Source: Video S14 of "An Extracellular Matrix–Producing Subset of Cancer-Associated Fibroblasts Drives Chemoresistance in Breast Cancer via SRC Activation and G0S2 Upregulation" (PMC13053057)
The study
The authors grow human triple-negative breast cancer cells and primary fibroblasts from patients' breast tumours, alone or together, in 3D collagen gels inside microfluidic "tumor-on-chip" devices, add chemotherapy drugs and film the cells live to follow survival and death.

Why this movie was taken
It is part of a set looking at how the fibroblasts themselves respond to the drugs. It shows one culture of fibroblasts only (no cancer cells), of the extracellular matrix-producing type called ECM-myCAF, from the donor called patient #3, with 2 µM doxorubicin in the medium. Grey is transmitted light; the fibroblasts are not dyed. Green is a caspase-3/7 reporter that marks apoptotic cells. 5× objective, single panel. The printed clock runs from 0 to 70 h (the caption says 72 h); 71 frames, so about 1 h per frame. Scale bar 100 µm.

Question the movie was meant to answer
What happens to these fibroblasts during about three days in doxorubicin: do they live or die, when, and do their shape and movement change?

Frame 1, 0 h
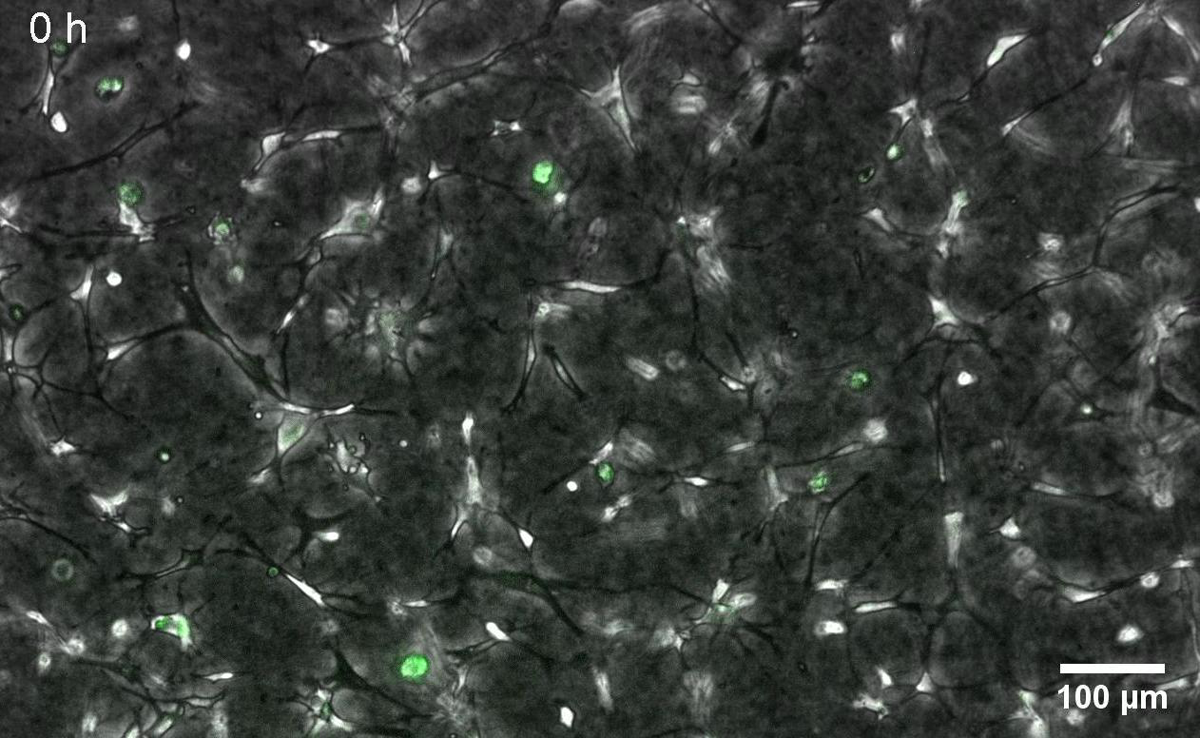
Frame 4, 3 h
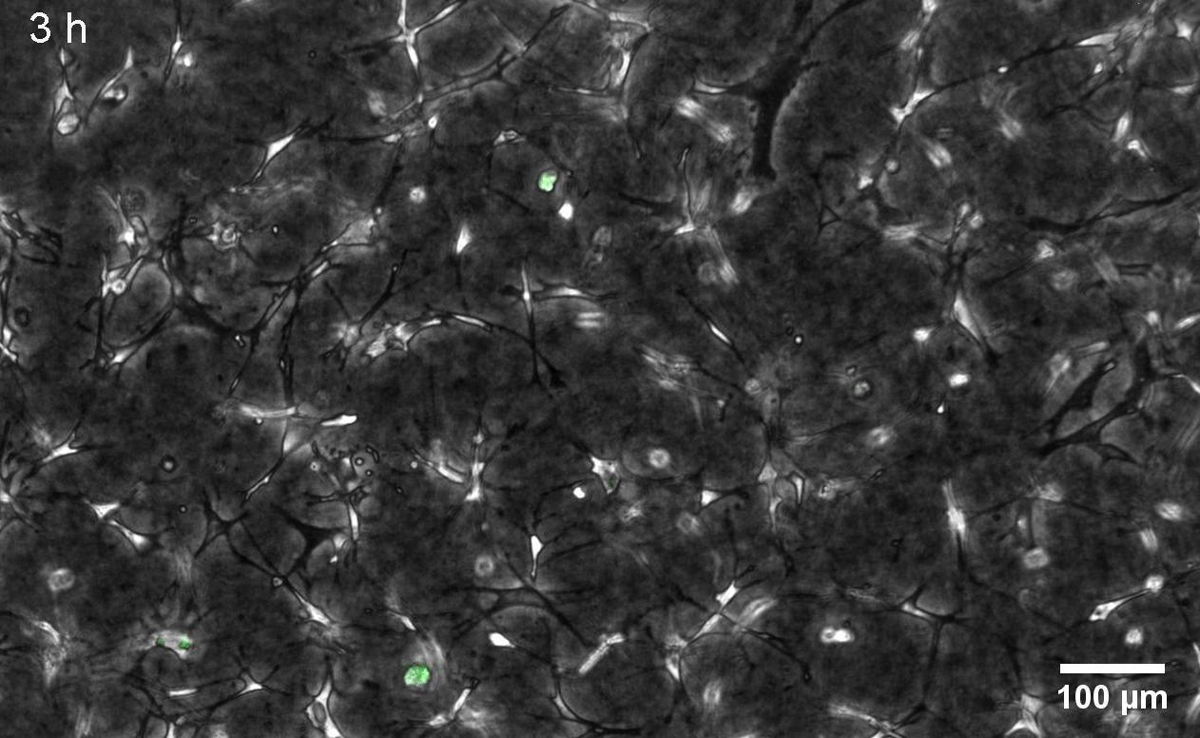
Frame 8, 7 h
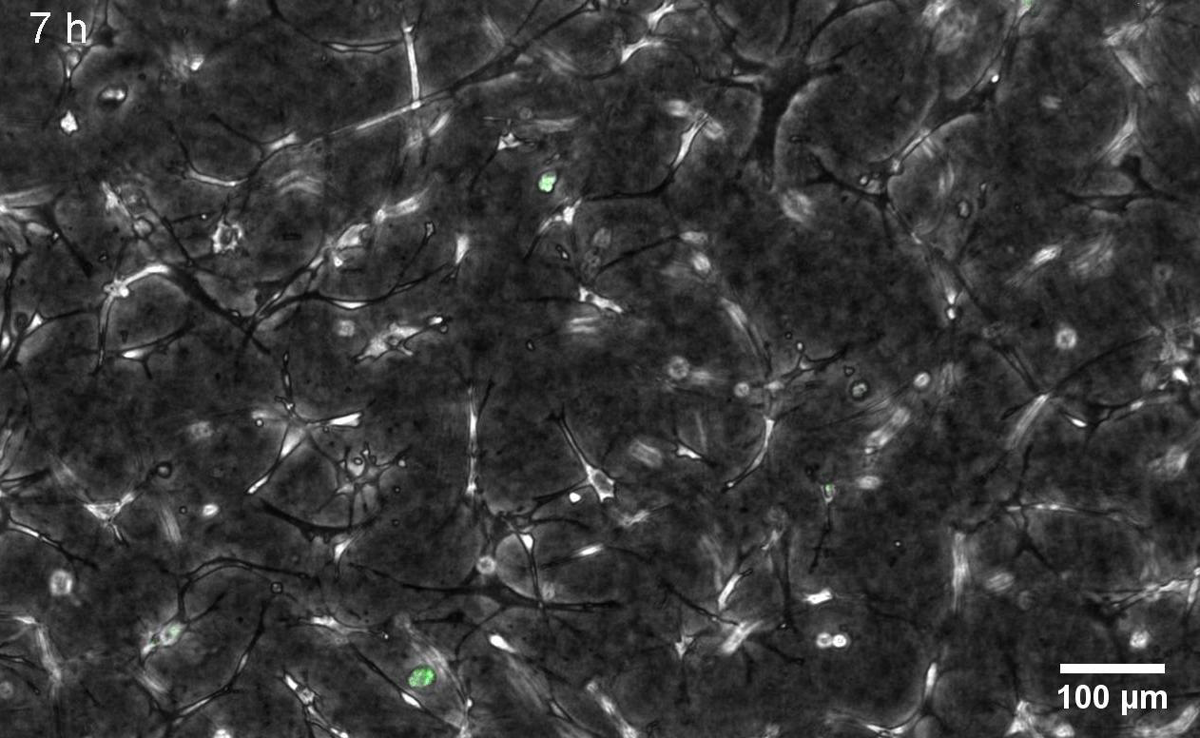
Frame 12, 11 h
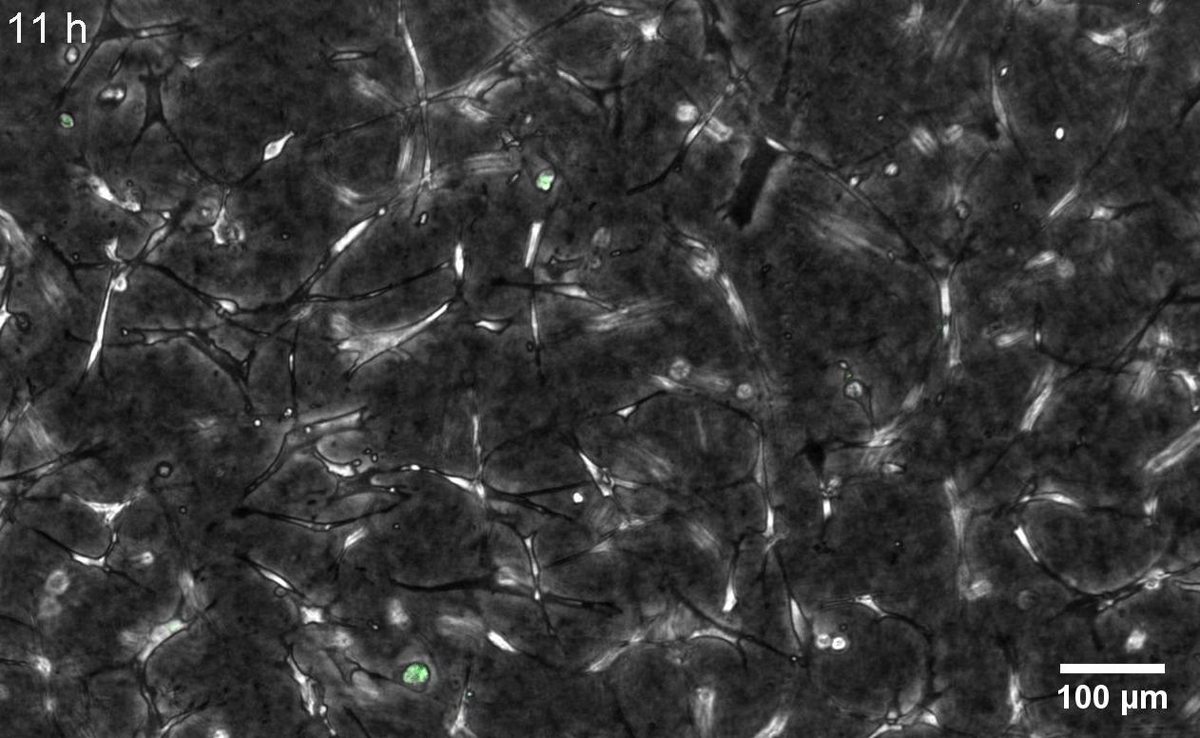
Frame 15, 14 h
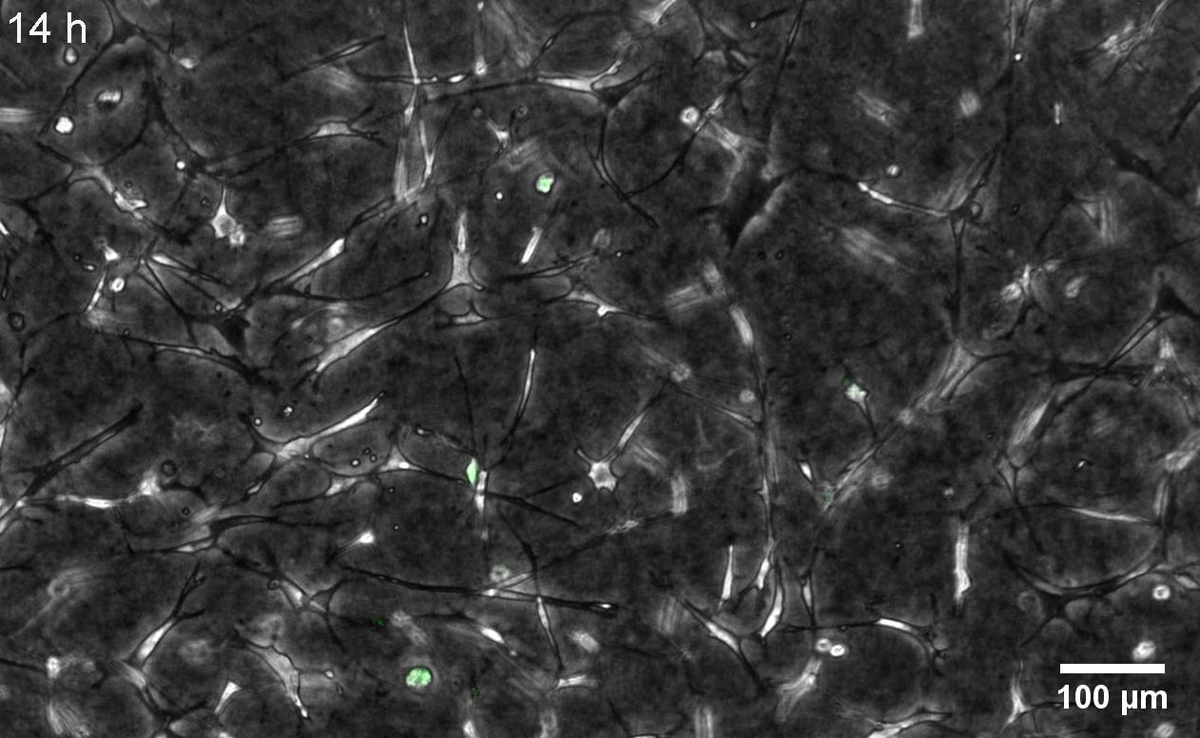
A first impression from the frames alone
A rounded, unlabelled body stays refractile and immobile for about 60 h, then turns caspase-positive. Seen: a compact bright body sits at nearly the same place in sampled frames from the start, showing no clear label, then is labelled at 62 h and weaker afterwards. Inference: if it is one cell, a rounded fibroblast can stay alive but unspread for days and die late, so roundness alone is not death. Alternatively, a caspase-independent corpse may take up or expose reporter late. Several other compact unlabelled bodies persist in the field, so this class could distort survival estimates based on shape or on label.

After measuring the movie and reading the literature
A round body shrinks, then lights up late
Among doxorubicin-treated tumour fibroblasts, one ball-shaped body that barely moved showed no death signal for about 60 hours, shrank by about a third at 58 hours and lit up for caspase at 61 to 62 hours, so it was probably alive while round, although no test of life was made.

What cannot be tested comes first: these movies carry no dye for membrane integrity or mitochondrial activity, so whether a round body is alive is inferred from its later behaviour.

The sighting itself is real. A refractile body about 14 um across stays at one site through the 71 frames. Its identity is uncertain only at 5-6 h, when a spread cell crawls over it; from 9 h no newcomer arrives. Green is exactly zero in all 49 isolated detections up to 59 h, appears at 61 h, peaks at 62 h and is gone by about 66 h.

White saturation was the main worry, and it does hide green: in a labelled corpse nearby the two are strongly anticorrelated (rho -0.86). Yet that corpse never reads zero, and the target reads zero at 34 h and 58 h, when little of it was saturated. After 66 h it is again little saturated and near zero, so the label truly faded below display.

The stills missed a size change. The body falls from 133 to 97 px2 between 57 and 58 h and never recovers. One of four references dips at that time, but recovers. Shrinkage followed by caspase signal fits apoptosis of a living cell better than late staining of an old corpse. A passing blurred cell is a real but weaker rival.

A second body gives the better evidence that such cells were alive. At (302,37) a thin cell arrives, rounds up by 17 h, stays round and unlabelled for about 33 h, then shrinks and lights up in the same frame.

The counts keep the claim small. Of six cell-sized S14 bodies round and unlabelled for at least 20 h, two were later labelled; four were not before tracking ended, and one of these shrank without label. Shrinkage clearly came first in one of three S14 cases. No convincing long case appeared in the three other movies opened; untreated S13 has a 13-h version. A paclitaxel-movie body stayed constant and unlabelled for 69 h, so stillness and constant size do not show life.

The paper's Fig. 3B marks elongated cells as living and green bodies as dead; round unlabelled bodies have no arrow, and no single-cell histories are given. Any bias in its counts is untested. Shrinkage before caspase signal is known (PMC2956638; PMC3901126), and reporter bleaching is known (PMC5261025). What is left is two long round intervals before label in one primary fibroblast culture: a modest new example, with roundness alone a poor marker of death in these two.

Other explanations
1. Caspase-independent corpse that exposes or takes up reporter late: about 12%. Against: shrinkage just before label; labelled-from-start references A and B keep their size. For: no viability dye; shrinkage without label occurs in (183,50).
2. Signal belongs to the blurred cell passing at f60-f65: about 10%. For: timing, off-centre signal at f63. Against: shrinkage at f59, signal centred at f64, the passing blur leaves unlabelled.
3. Label already present but hidden by saturation, revealed by the passing blur: about 5%. For: the same effect is measured in the corpse (rho -0.86; its green rises at f67-f68). Against: f35 and f59 read 0 where the corpse would read at least 7.5. A label below the display cut-off cannot be excluded.
4. Replacement by another cell: under 2% after f10; about 8% at f6-f7, which would still leave over 50 h round.
5. Focus change mimicking shrinkage: about 5%; one of four references dips at f59-f60 but recovers.

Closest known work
Nearest opened: PMC2956638: in single retinal cells, body shrinkage comes hours before caspase-3/7 signal. Same order; differs in cell type, stress and absence of a days-long round state.
PMC3901126 (opened): apoptotic shrinkage starts before caspase-3 activation; population measurements in other cells.
PMC4683324 (opened): CellEvent time-lapse; rounding after medium change and before division, so rounding is not death.
PMC5261025 (opened): CellEvent-type reporter is slower, labels fewer cells than annexin V and bleaches over 48 h.
PMC8034728 (opened): same chip method, counting caspase transitions in pre-stained cancer cells.
PMC5732527, PMC1318462: seen in search only.
Left as new: two doxorubicin-treated primary breast-tumour fibroblast-culture bodies with about 33 and 58 h of round, unlabelled state before label.

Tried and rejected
A first tracker with a 7-px limit lost the body after f47 and was replaced. My first statement that all size references were flat at f57-f61 was wrong: (579,493) dips. 'Shrinkage before label' as a rule is withdrawn (1 of 3 in S14). Largest area step as a death marker was too noisy: never-labelled tracks reach 0.69-0.72. Label durations (33 of 70 S14 tracks at most 4 frames) mix debris and flicker; not used as deaths. S13 (800,584), apparently round then spreading, loses continuity at f17-f23; not used as proof of life. Compact-body counts (30 unlabelled at f2, 13 at f71) may include other bright shapes; not used as survival.

